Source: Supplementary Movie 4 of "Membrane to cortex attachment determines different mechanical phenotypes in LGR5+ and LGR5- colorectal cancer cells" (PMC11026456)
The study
The authors use tumour organoids grown from colorectal cancer patients to compare the mechanical properties of cells that express the stem-cell marker LGR5 (LGR5+) with cells that do not (LGR5-).

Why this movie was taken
It belongs to the confinement experiments. Organoids were dissociated, and sorted LGR5+ and LGR5- single cells were mixed 1:1 and pressed between two parallel, non-adhesive (PLL-g-PEG coated) surfaces in a dynamic cell confiner. The gap is probably 4.5 µm and the organoid line probably PDO7, but the caption states neither. Left panel: LGR5+ cells are red (TdTomato driven by the endogenous LGR5 promoter), LGR5- cells are unlabelled, and all nuclei are blue (live nuclear dye), over a transmitted-light image. Right panel: the same field in transmitted light with cell tracks overlaid; tracking follows the centroids of segmented nuclei, linked between frames by proximity. One frame every 5 min from 0 to 100 min; the clock is printed. Scale bar 25 µm.

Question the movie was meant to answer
How do LGR5+ and LGR5- cells behave and move under confinement, and do they differ?

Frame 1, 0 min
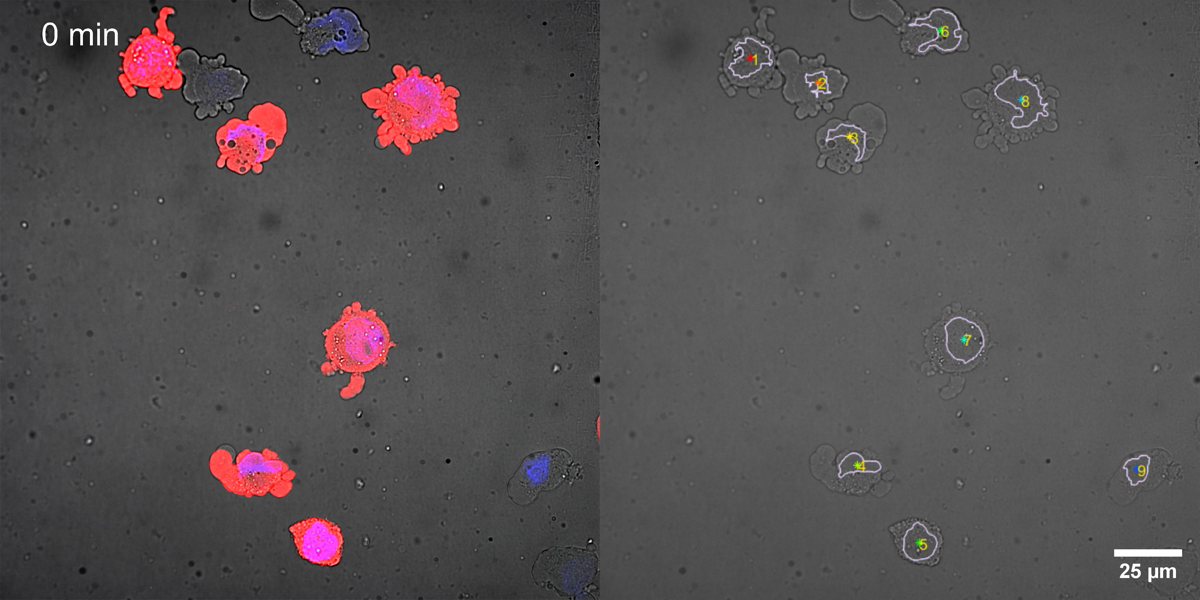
These are single colorectal cancer cells taken out of their organoid epithelium and flattened between two surfaces they cannot grip. The LGR5 promoter drives TdTomato in the stem-like cells, while LGR5- cells carry only the nuclear dye. Without neighbours or matrix, shape depends mainly on the contractile actomyosin cortex, its attachment to the membrane, cytoplasmic pressure and the nucleus, the largest stiff organelle. In other cell types, moderate confinement stretches nuclear membranes and raises contractility through calcium and the nuclear tension sensor cPLA2, though blebbing in narrower channels did not need this pathway [PMC12404997]. The experiment asks whether LGR5 state alters the response.

The cells are already blebbing, so cortical tension and pressure are probably high. Several LGR5+ cells bear rounded blebs around most of their edge, filled with TdTomato-containing cytosol but no nucleus, which suggests contraction without a settled front. Two others, tracks 3 and 4, have one dominant bleb, a possible start of polarity, while track 5 remains compact. Among LGR5- cells, track 2 has a cluster of small blebs, and a large bulge lies beside track 6. LGR5- track 9 is the most polarised cell: a clear lobe on one side of its nucleus, granular cytoplasm with a clump of small vesicles on the other. Several nuclei are indented or crescent-shaped, apparently squeezed against other cell contents, including vacuoles in track 3. Blebbing is therefore not exclusive to either population; one frame cannot show movement.

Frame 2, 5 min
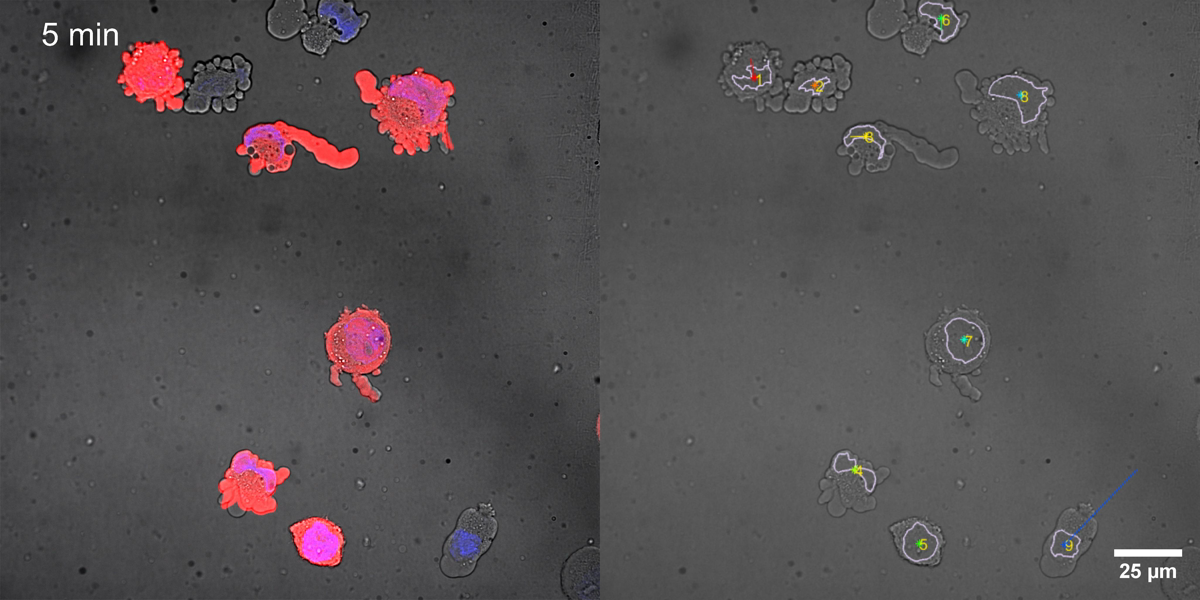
One LGR5- cell has turned its contractility into travel, while most others, of both types, bleb in place. Track 9 has moved nearly 40 µm (about 8 µm/min), toward the side where its clear lobe lay. It is now elongated, with the smooth end facing forward and granular cytoplasm behind, as if one stable bleb leads. Confined zebrafish cells led by a stable bleb reach about 17 µm/min on fibronectin, but some stay put on PEG despite strong cortical flow [PMC4328143], so how this cell grips the coated walls is an open question. The similarly bright nucleus and the clump of vesicles still at its rear support the link, though one jump near a second LGR5- cell leaves some doubt.

In LGR5+ track 3, the broad bleb has given way to a slender, TdTomato-filled extension nearly 30 µm long. Nucleus and vacuoles stay behind in a body that shifts only about 5 µm, so protrusion alone is not migration. LGR5+ track 4 has lost its large bleb and its nucleus is bent, so the polarity suggested earlier did not last. Tracks 2 and 8 replace blebs around their edges, probably giving opposing pushes; track 2's dim nucleus has also lost its round outline. Track 5 remains compact and still.

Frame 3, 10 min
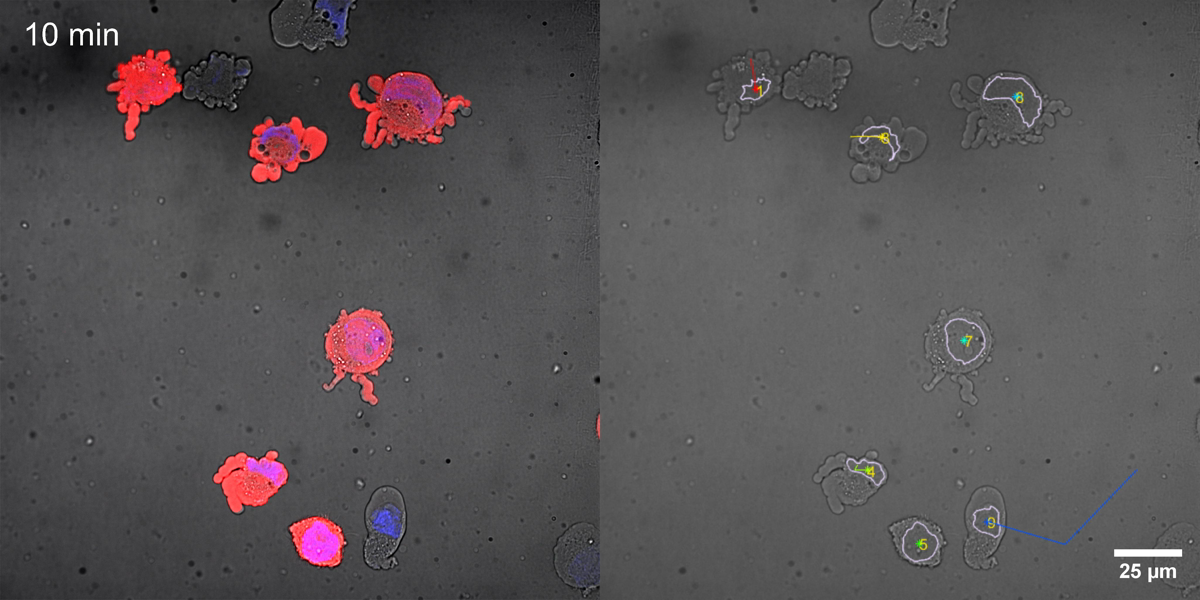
The LGR5- cell on track 9 keeps travelling, now turning. It covers about 30 µm (roughly 6 µm/min) and veers about 60°, and this second long step makes a mistaken link less likely. Its clear front has swung toward its next side while the granular cytoplasm, with the same clump of vesicles, still lies behind the nucleus. Front and rear turned together, so the cell has probably steered by rotating a lasting front-rear axis rather than replacing its front, although a new bleb formed and spread within the 5-min gap cannot be excluded. Cortical flow and friction with the walls probably carry the body.

LGR5+ track 3 has lost its slender extension and now has a broad bleb on that side and smaller blebs elsewhere. Its nucleus advances only about 6 µm toward it, so most of the protrusion was probably drawn back by a reassembled, contracting cortex. Tracks 1 and 8 extend slender TdTomato-filled processes, but track 8's point in several directions and its nucleus barely moves. Track 4's nucleus shifts to one side, opposite its largest blebs; tracks 5 and 7 stay put. LGR5- track 2 still blebs in place and is no longer tracked. Its nuclear dye has drawn into a narrow strand, with a separate patch inside a bleb, so its nucleus may be breaking up.

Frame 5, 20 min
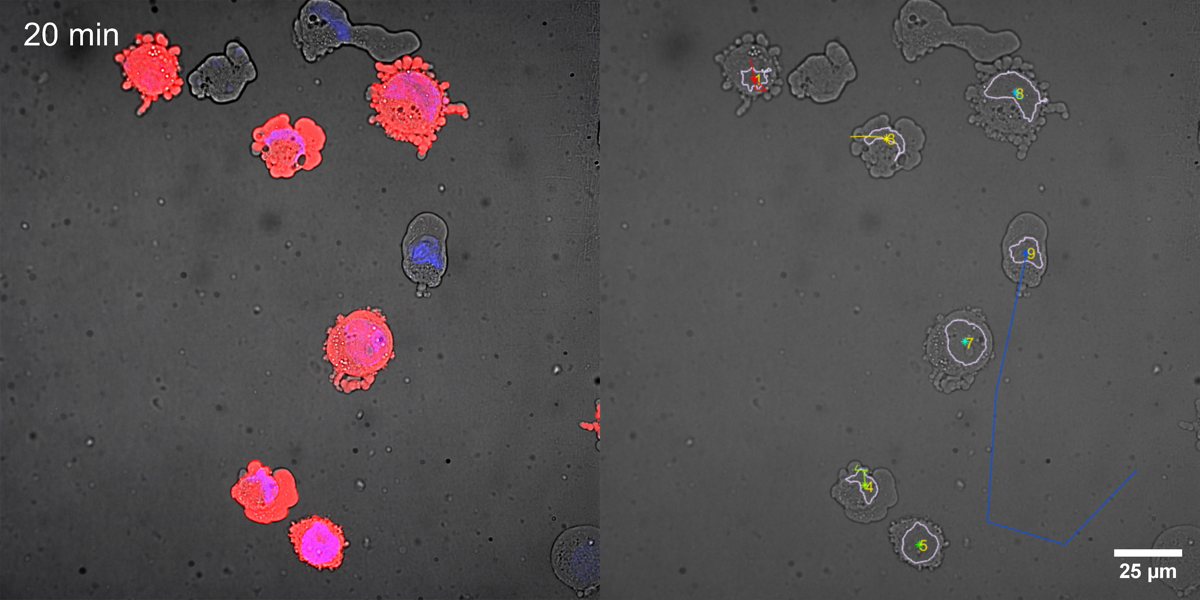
The LGR5- cell on track 9 has settled into persistent, faster migration, about 100 µm along a nearly straight path (roughly 10 µm/min). It goes where the clear end seen at 10 min pointed, which supports that end as the front. Granular cytoplasm trails the nucleus and small blebs cluster at the rear, as expected if rearward cortical flow holds one stable front. Passing close beside LGR5+ track 7 did not stop it.

The LGR5- cell first labelled track 6, near the top edge, sends out a lobe about 30 µm long, its nucleus elongating near the base. Track 2's LGR5- cell changes for another reason: its small blebs disappear, its outline smooths, dark granules cluster inside, and its nuclear dye now sits in three or four small separate spots. The nucleus has fragmented, so the cell is probably dying by apoptosis and its earlier blebbing may have been part of that. Caspase-cleaved ROCK1 drives such contraction and blebbing in other cells [PMC8087448]. Chromatin pinched into blebs of a living cell would be the alternative.

LGR5+ cells stay put. Track 3's largest blebs switch sides and back, so pushes probably cancel over time. Track 4 forms a new broad bleb, but its nucleus shifts only about 5 µm. The slender processes of tracks 7 and 8 shorten or give way to small blebs.

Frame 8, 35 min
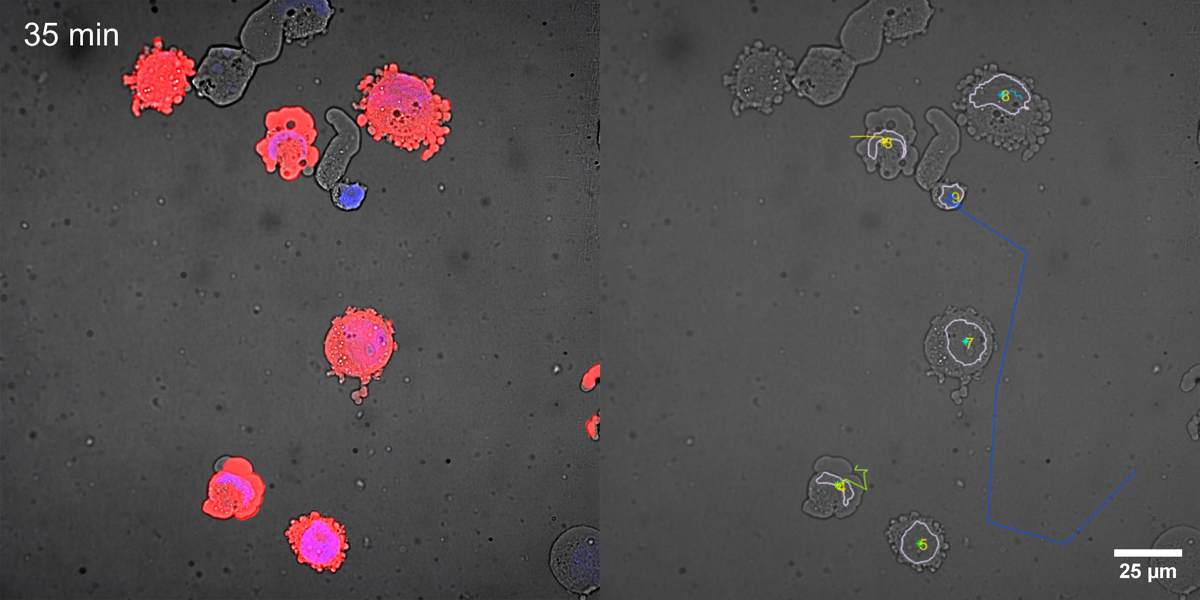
The migrating LGR5- cell on track 9 loses its polarity and stalls. It travels about 35 µm more by 25 min, veering sharply toward LGR5+ track 3, but a clear lobe already projects behind its nucleus. The nucleus then barely moves, ending in a small, granular body beyond a tight constriction from a nearly 30 µm lobe. Cortical contraction probably drove cytoplasm through a narrow neck that the stiff nucleus could not follow. Whether the two parts remain joined is unclear, and the brighter, smaller nucleus may be less flattened or condensing. Contact with track 3's large bleb might have contributed.

The LGR5- cell at the top edge reverses polarity, replacing its lobe with one on the opposite side, opposite small rear blebs; by 35 min this lobe touches track 2's cell. That cell rounds up without blebs, its separate dye spots unchanged, as expected of a dying cell with no working cortex to shape it.

LGR5+ track 3 makes and withdraws blebs on changing sides without net travel. Track 4 drifts about 10 µm. Track 5, compact until now, starts small blebs around its edge and spreads by about 15%. Track 1's cell steps away from track 2's cell and back into contact, a few micrometres at a time. Tracks 7 and 8 essentially stay put.

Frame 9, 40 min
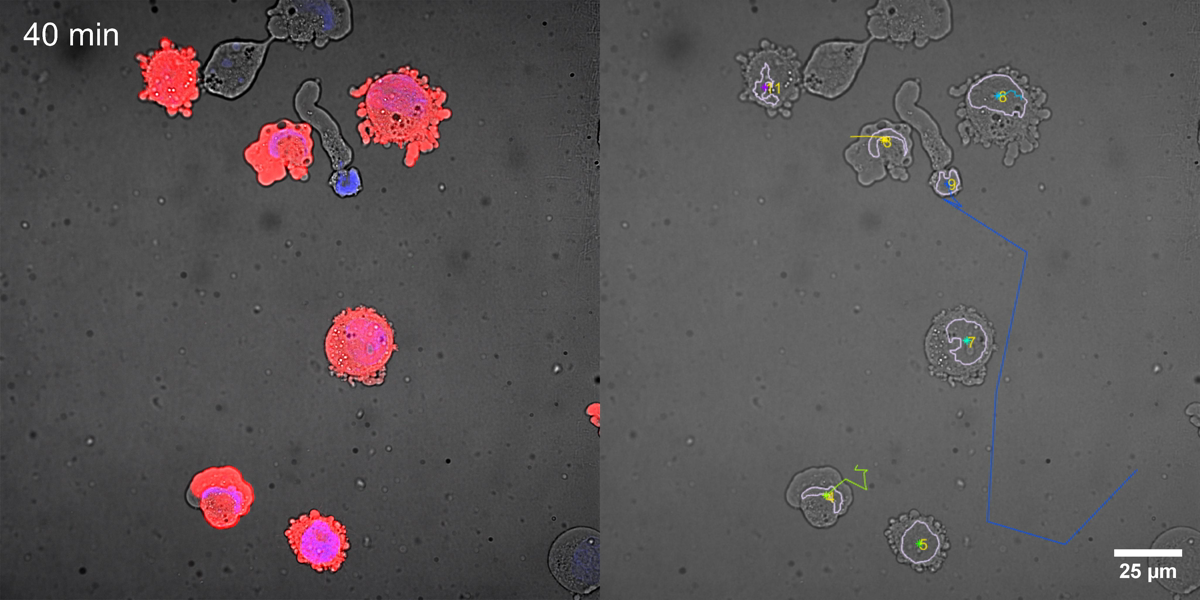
The stalled LGR5- cell on track 9 is repolarising. Its lobe, formerly behind the nucleus, now leads: the smooth tip pushes about 14 µm between LGR5+ tracks 3 and 8, while the nucleus follows only about 5 µm. Both parts moving the same way suggests they are still joined and the lobe is towing the rest, though I cannot exclude separation. The nucleus is now notched near the neck, and a speck of nuclear dye sits at the lobe's base, perhaps chromatin being squeezed through. The nucleus would then be limiting speed.

The LGR5- cell at the top edge moves away from track 2's probably dying cell, which stretches into a teardrop joined to it by a thin strand. The opposite pole of the teardrop still touches LGR5+ track 1. Residual adhesion probably transmits the pull at one or both ends, so the teardrop is a passively stretched body, not a polarising cell.

LGR5+ track 3 swaps its main bleb to another side without net travel. Track 4 gathers its lobes into one broad bleb and shifts about 6 µm. Tracks 5, 7 and 8 bleb in place.

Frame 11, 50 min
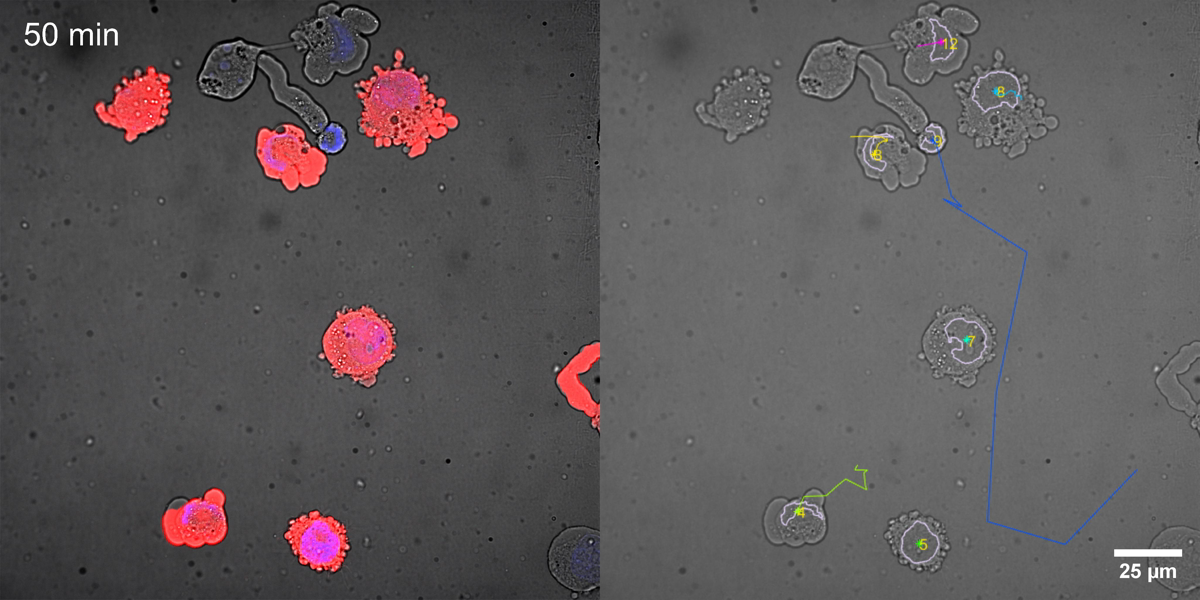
The LGR5- cell on track 9 is one connected cell and is travelling again, slowly. Its nucleus moves about 13 µm toward the lobe, then only 4 µm more, still rounded behind the constriction. The lobe tip keeps advancing until it touches track 2's former LGR5- cell. The front therefore outpaces the nucleus, in line with a nuclear brake at the neck.

The top-edge LGR5- cell, now track 12, pushes out a large lobe, then replaces it with several blebs. The strand to its teardrop-shaped neighbour lengthens to nearly 20 µm as that neighbour rounds up, probably a membrane tether transmitting little force.

LGR5+ cells are not all stationary. The one near the teardrop cell moves about 16 µm away with slender processes ahead, though its dim nucleus is no longer tracked. Track 4 drifts about 12 µm, and an LGR5+ cell entering from the edge sends in a long, bending lobe, its nucleus unseen. Tracks 5, 7 and 8 bleb in place.

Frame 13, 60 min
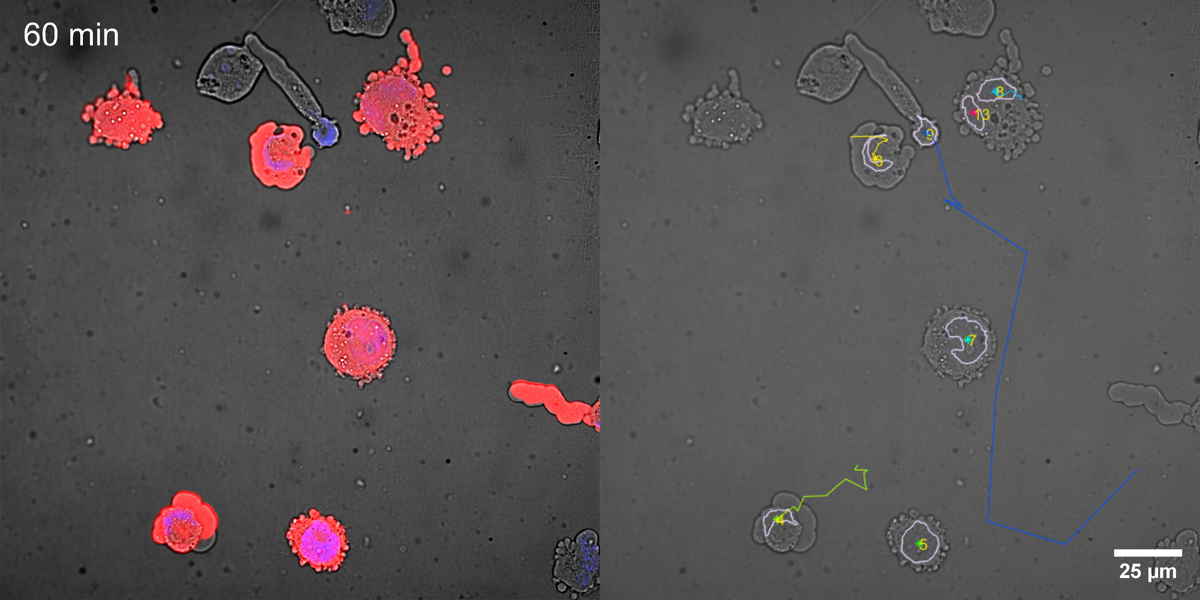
An LGR5- cell begins what is probably apoptosis. The one nearest track 9's starting point, partly out of view, was large, smooth and round with diffuse nuclear dye; at 55 min blebs burst out around its edge, and by 60 min it has drawn in and its dye has gathered into brighter clumps, as expected when chromatin condenses and the cortex contracts strongly.

The LGR5- cell on track 9 keeps its polarity but slows again. Its lobe straightens and the tip slides another 6 µm or so along track 2's former cell, while the nucleus advances only 3-4 µm and stays behind the neck, so the nucleus probably still limits travel. Track 12 moves about 13 µm away, partly leaving view. The strand still joins it to the teardrop cell at 55 min and runs on toward the edge at 60 min, though its far end is then unseen.

An LGR5+ cell at the side shows the same architecture as track 9: its lobe, reoriented since 50 min, grows from about 24 to 33 µm, while the neck and a nucleated body behind it stay put. A long lobe ahead of a nucleus is therefore not specific to LGR5- cells.

The LGR5+ cell beyond the teardrop neighbour takes two more steps of about 5 µm each, and track 4's nucleus drifts about 7 µm. Tracks 3, 5, 7 and 8 bleb in place; "track 13" is probably track 8's dim nucleus segmented in two, not division.

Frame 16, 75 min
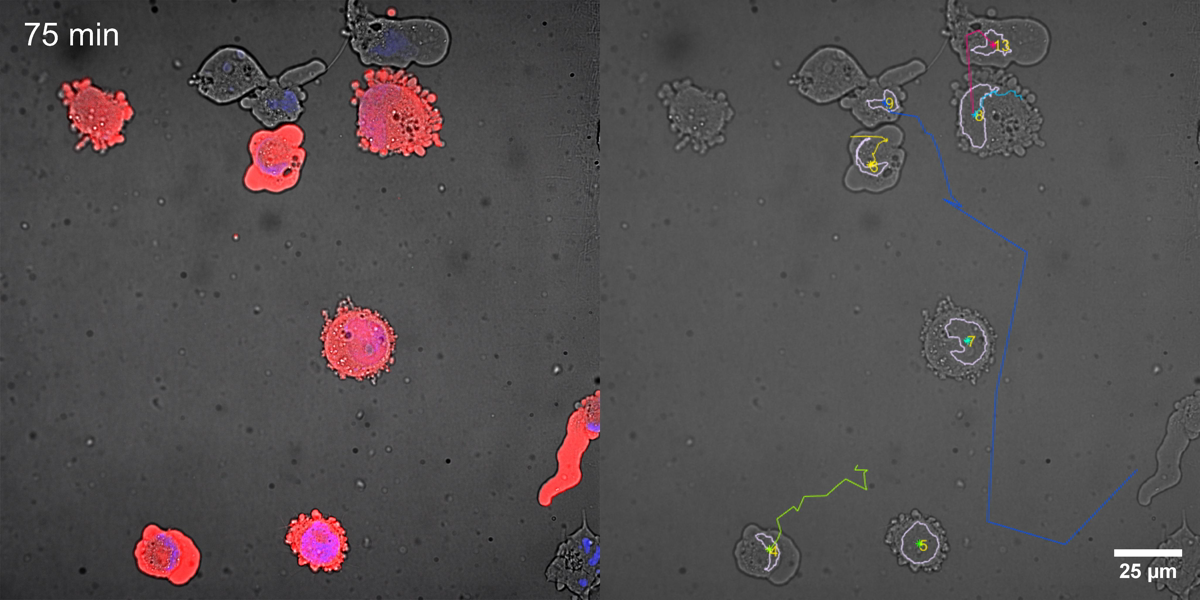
The LGR5- cell on track 9 loses its towing lobe, and its nucleus finally catches up. The lobe shortens and broadens as the nucleus advances about 17 µm in total, and the neck disappears. Returning cytoplasm may have reopened it. The nucleus becomes broader and dimmer, so temporary rounding now fits better than irreversible condensation. A slender extension, then a blunt lobe, emerges away from track 2's former cell. The thin strand from the top-edge LGR5- cell now ends on track 9's cell, at 75 min on the tip of this lobe, so contact or the strand's pull may have favoured this repolarisation.

The top-edge LGR5- cell comes back into view, switching from a lobe on one side to a broad, smooth one on the other, opposite small blebs. Track 13 has jumped onto its nucleus from track 8's, so that step is a linking error.

The LGR5- cell that began blebbing at 55 min goes on dying: its nuclear dye keeps brightening and breaks into separate bodies, and its blebbed edge turns angular, with a thin fibre at one point. This is the pattern of apoptotic nuclear fragmentation.

The LGR5+ cell at the side shortens its long lobe, sprouts competing ones, then extends another of about 35 µm in a new direction, while its body barely advances. Track 4's nucleus drifts about 12 µm, and the untracked LGR5+ cell moves about 10 µm. Tracks 3, 5, 7 and 8 bleb with little net travel.

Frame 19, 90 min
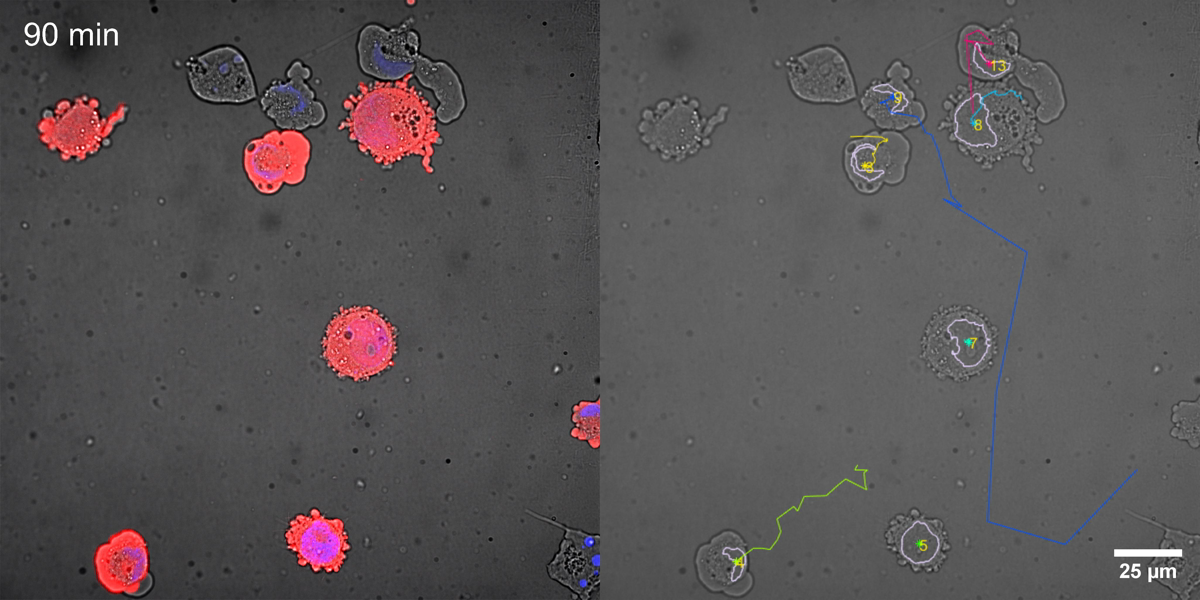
An LGR5- cell again builds a strong front that its nucleus does not follow. The top-edge cell (now carrying label 13) pushes cytoplasm through a narrow neck into a lobe nearly 30 µm long, bending around LGR5+ track 8, while its crescent nucleus stays in the body and shifts only a few micrometres. This repeats track 9's earlier architecture, so the nucleus probably limits travel here too. Track 9 itself has stalled: its blunt lobe is replaced by one briefly bridging to track 2's former cell, then by short lobes and blebs, with little nuclear displacement. The strand between track 9 and the top-edge cell is still there, about 30 µm long, and neither nucleus is visibly dragged along it.

LGR5+ track 4 moves another 14 µm or so, for about 55 µm net since the start. My word "drift" undersold it: this is slow, persistent migration at roughly 1 µm/min, without a long leading lobe. The LGR5+ cell at the side extends a competing lobe, then withdraws both to small blebs without net travel. The untracked LGR5+ cell shifts about 10 µm; tracks 3, 5, 7 and 8 bleb in place. In the dying LGR5- cell, the dye has rounded into a few bright bodies and blebbing has stopped.

